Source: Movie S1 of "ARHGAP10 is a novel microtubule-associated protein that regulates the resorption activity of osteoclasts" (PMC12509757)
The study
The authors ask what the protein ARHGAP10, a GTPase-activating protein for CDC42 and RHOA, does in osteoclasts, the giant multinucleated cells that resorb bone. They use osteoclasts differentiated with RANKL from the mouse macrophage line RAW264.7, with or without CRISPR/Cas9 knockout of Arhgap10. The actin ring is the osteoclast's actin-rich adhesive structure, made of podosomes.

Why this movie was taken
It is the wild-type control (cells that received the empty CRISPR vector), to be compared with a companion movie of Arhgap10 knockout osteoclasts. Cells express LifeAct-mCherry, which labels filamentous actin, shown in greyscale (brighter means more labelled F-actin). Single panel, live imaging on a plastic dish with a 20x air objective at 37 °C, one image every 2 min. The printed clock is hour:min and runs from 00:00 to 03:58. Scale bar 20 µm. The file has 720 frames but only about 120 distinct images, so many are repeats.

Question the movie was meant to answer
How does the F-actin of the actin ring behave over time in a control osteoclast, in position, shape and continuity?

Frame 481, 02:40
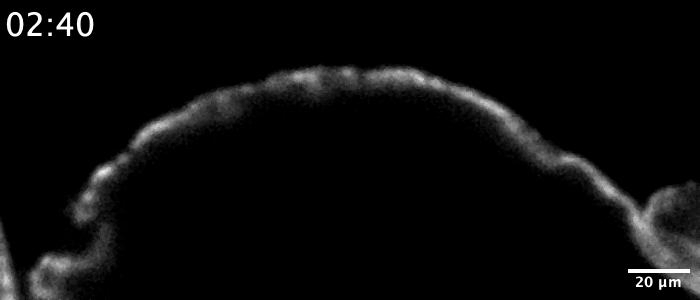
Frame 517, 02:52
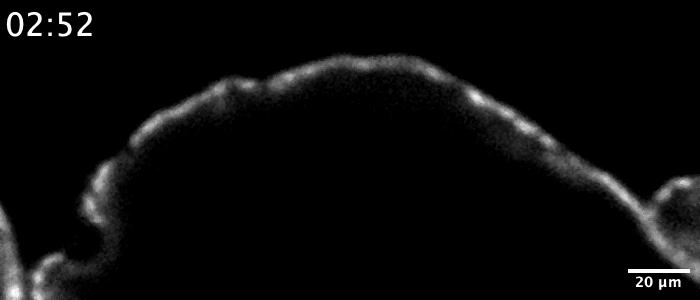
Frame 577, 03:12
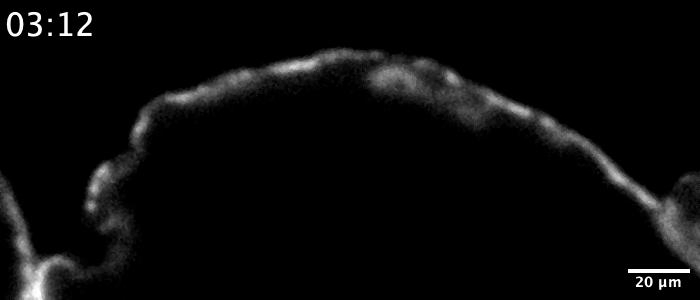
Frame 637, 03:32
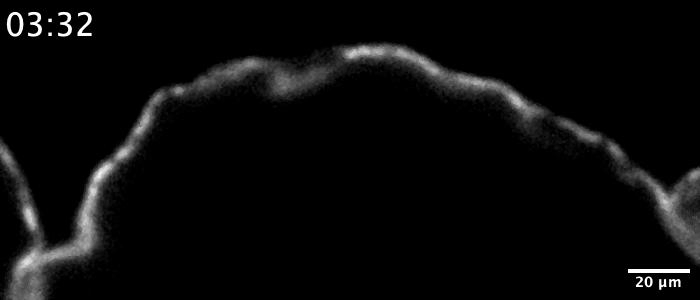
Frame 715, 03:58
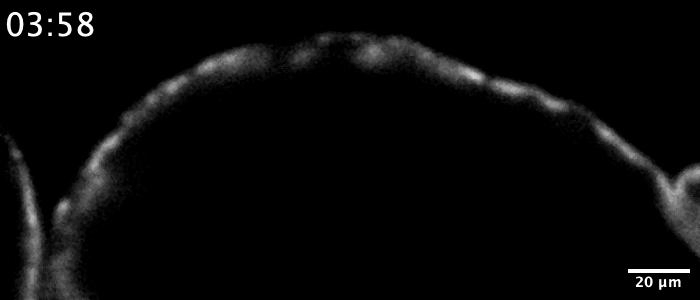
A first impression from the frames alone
Notch closes in two phases: dim, broad spreading, then a dense belt that straightens. Seen: the inner turn moves outward at 03:18-03:22 while its F-actin is faint and broad. Only afterwards does it become very bright (03:28-03:30), with straight sides and a sharp corner at 03:32 that flattens into one straight line by 03:36. Established: in wound-like concave edges, lamellar crawling and a contractile cable can both move the edge, and line tension on a concave edge pulls it outward. Inference: podosomes or actomyosin condensing along the concave edge may act like a purse-string that finishes a closure begun by dim spreading. The notes describe the order but not this possible change in driving force.

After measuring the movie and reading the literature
Dent in osteoclast edge fills, brightens, then straightens
In one deep pocket at the edge of one living osteoclast, faint spread-out actin filled the pocket first and then gathered into a bright narrow band as the edge straightened and moved on outward, but whether the band pulls like a drawstring is untested.

The force behind this event cannot be tested here: there is no membrane, myosin or adhesion marker and no perturbation. What follows rests on one deep notch in one cell.

Osteoclasts on plastic carry a peripheral belt of podosomes. In this control cell the left part of the belt folds inward from about 02:28 and forms a deep pocket beside a convex lobe. The reader saw the pocket close in two steps, and the pixels support that order.

From 03:18 to 03:22 the outer limit of F-actin moves into the pocket while the signal is weak and wide; the inner limit stays put. The band then brightens until 03:28 while its outer edge advances more slowly. Summed local signal rises about 1.75-fold, while a reference stretch of ring slightly dims. This points to local actin gain, not only squeezing, and against a focus or gain change. From 03:28 to 03:36 the inner limit sweeps outward, the band narrows, and a corner opens into a line.

Does the bright belt pull the edge straight? Tension between fixed ends should not push a convex lobe out, and should stop at the chord. The lobe stood still until 03:30 and then moved outward. The edge reached the 03:28 chord by 03:36 and was 3-4 µm beyond it at 03:40. So outward advance of F-actin continued, and tension alone is a poor account. Tension as a helper remains open: the deepest scan moved about twice as fast after condensation, and the lobe waited, as protruding regions do in epithelial gaps where crawling and cable tension were measured (PMC4510701).

Several results go against a general rule. The same notch brightened at 02:38-02:44 and deepened instead of closing. A shallower indentation at 02:02-02:10 repeats dim-then-dense, with a similar rise in signal, but its outer edge hardly advanced. A third gap closed between two images. In the knockout movie, of three dim patches inspected, one condensed on the outer side and two on the inner side. Around the ring, dim and bright states do not predict different net advance.

The simplest reading is loosening and re-forming of the podosome belt at a spreading edge, the concave part filling first. Because the background is clipped to zero and faint films precede the belt, the membrane may have led the actin.

The source paper's Fig. 4, the passages read and the supplement text do not show the event. I rate it a new example of known edge behaviour.

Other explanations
1. Purse-string or line tension added to spreading (the reader's idea), about 0.2; untested. FOR: bright continuous belt, straight arms, faster concave advance after condensation, stalled lobe (pattern attributed to crawling plus cable tension in PMC4510701). AGAINST: the convex lobe did not move back at 03:18-03:40 and the edge went 3-4 µm beyond the fixed chord, which tension alone between fixed ends does not predict; a sharp vertex is not the smooth arc of a free cable unless pinned; brightening at 02:38-02:44 did not close the notch. n = 1.

2. Membrane already outside and only the actin moved, about 0.15 as the main cause. FOR: background is clipped to 0, so an actin-poor lamella would be invisible; faint film in the pocket at 03:18 and a faint outer margin at 03:22; in the second indentation a faint outer veil and a nearly unmoved outer edge preceded the belt. AGAINST: pocket signal near 0 at 02:58-03:14, which clipping weakens; the later passage beyond the chord is into previously black space.

3. Zippering along the neighbouring cell at the cleft: may shape the lower end (apex moves), but does not explain dim filling or the lobe's advance.

4. Artefact (focus, gain, saturation, repeated frames): below 0.05. Rivals 1-3 can coexist.

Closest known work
NEAREST: PMC4510701 (passages opened): in epithelial gaps, parts of the edge where the tissue is concave advance faster, and protruding parts halt until neighbours reach the same level, attributed to crawling plus purse-string tension. Same: order of advance and the waiting lobe. Differs: multicellular sheets, measured myosin and tension. Left as new here: the same geometry in a single osteoclast's podosome belt, with a local rise in F-actin and dim-to-dense order, in one event.
PMC8639228 (passages opened): same kind of LifeAct osteoclast imaging; belt overlap over 3 min and podosome life span 2.5 min in WT; no notch closure in passages read.
PMC5550915 (passages opened): EGFP-actin in RAW264.7 osteoclasts; short-lived bulk actin flow in belts, myosin IIA on both sides of the belt; no concave-edge closure in passages read.
PMC5979552 (passages opened): podosome fields as actin waves; no notch case in passages read.
PMC10834693 (passages opened): RHOA and osteoclast actin rings; not this event.
PMC12527913 (search abstract only): crawling at convex and purse-string-like motion at concave epithelial edges.

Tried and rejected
A first notch axis crossed the lobe tip and was replaced. Lagoon area by threshold leaked in several frames and is not used for rates. The convex-hull test leaked at 03:40 and was replaced by chord scans; scan f=.9 is unreliable because of the neighbour cell.
Ring-wide one-step correlations (dim or wide before advance, |rho| about 0.2-0.35) look supportive but are largely a detection effect, because a dim band makes the thresholded edge dip. Bracketing each event by ±10 min gave the same median advance in the main movie, 9 px for dim, bright and all, so a ring-wide 'dim means fast' rule is rejected. That test did register the expected dip at lag 0.
The second indentation does not repeat the outward spreading, and 2 of 3 KO patches condensed on the inner side, so 'condensation closes dents' is rejected as a general rule.
Eight literature searches found no report of osteoclast notch closure; only the open PMC set was covered.

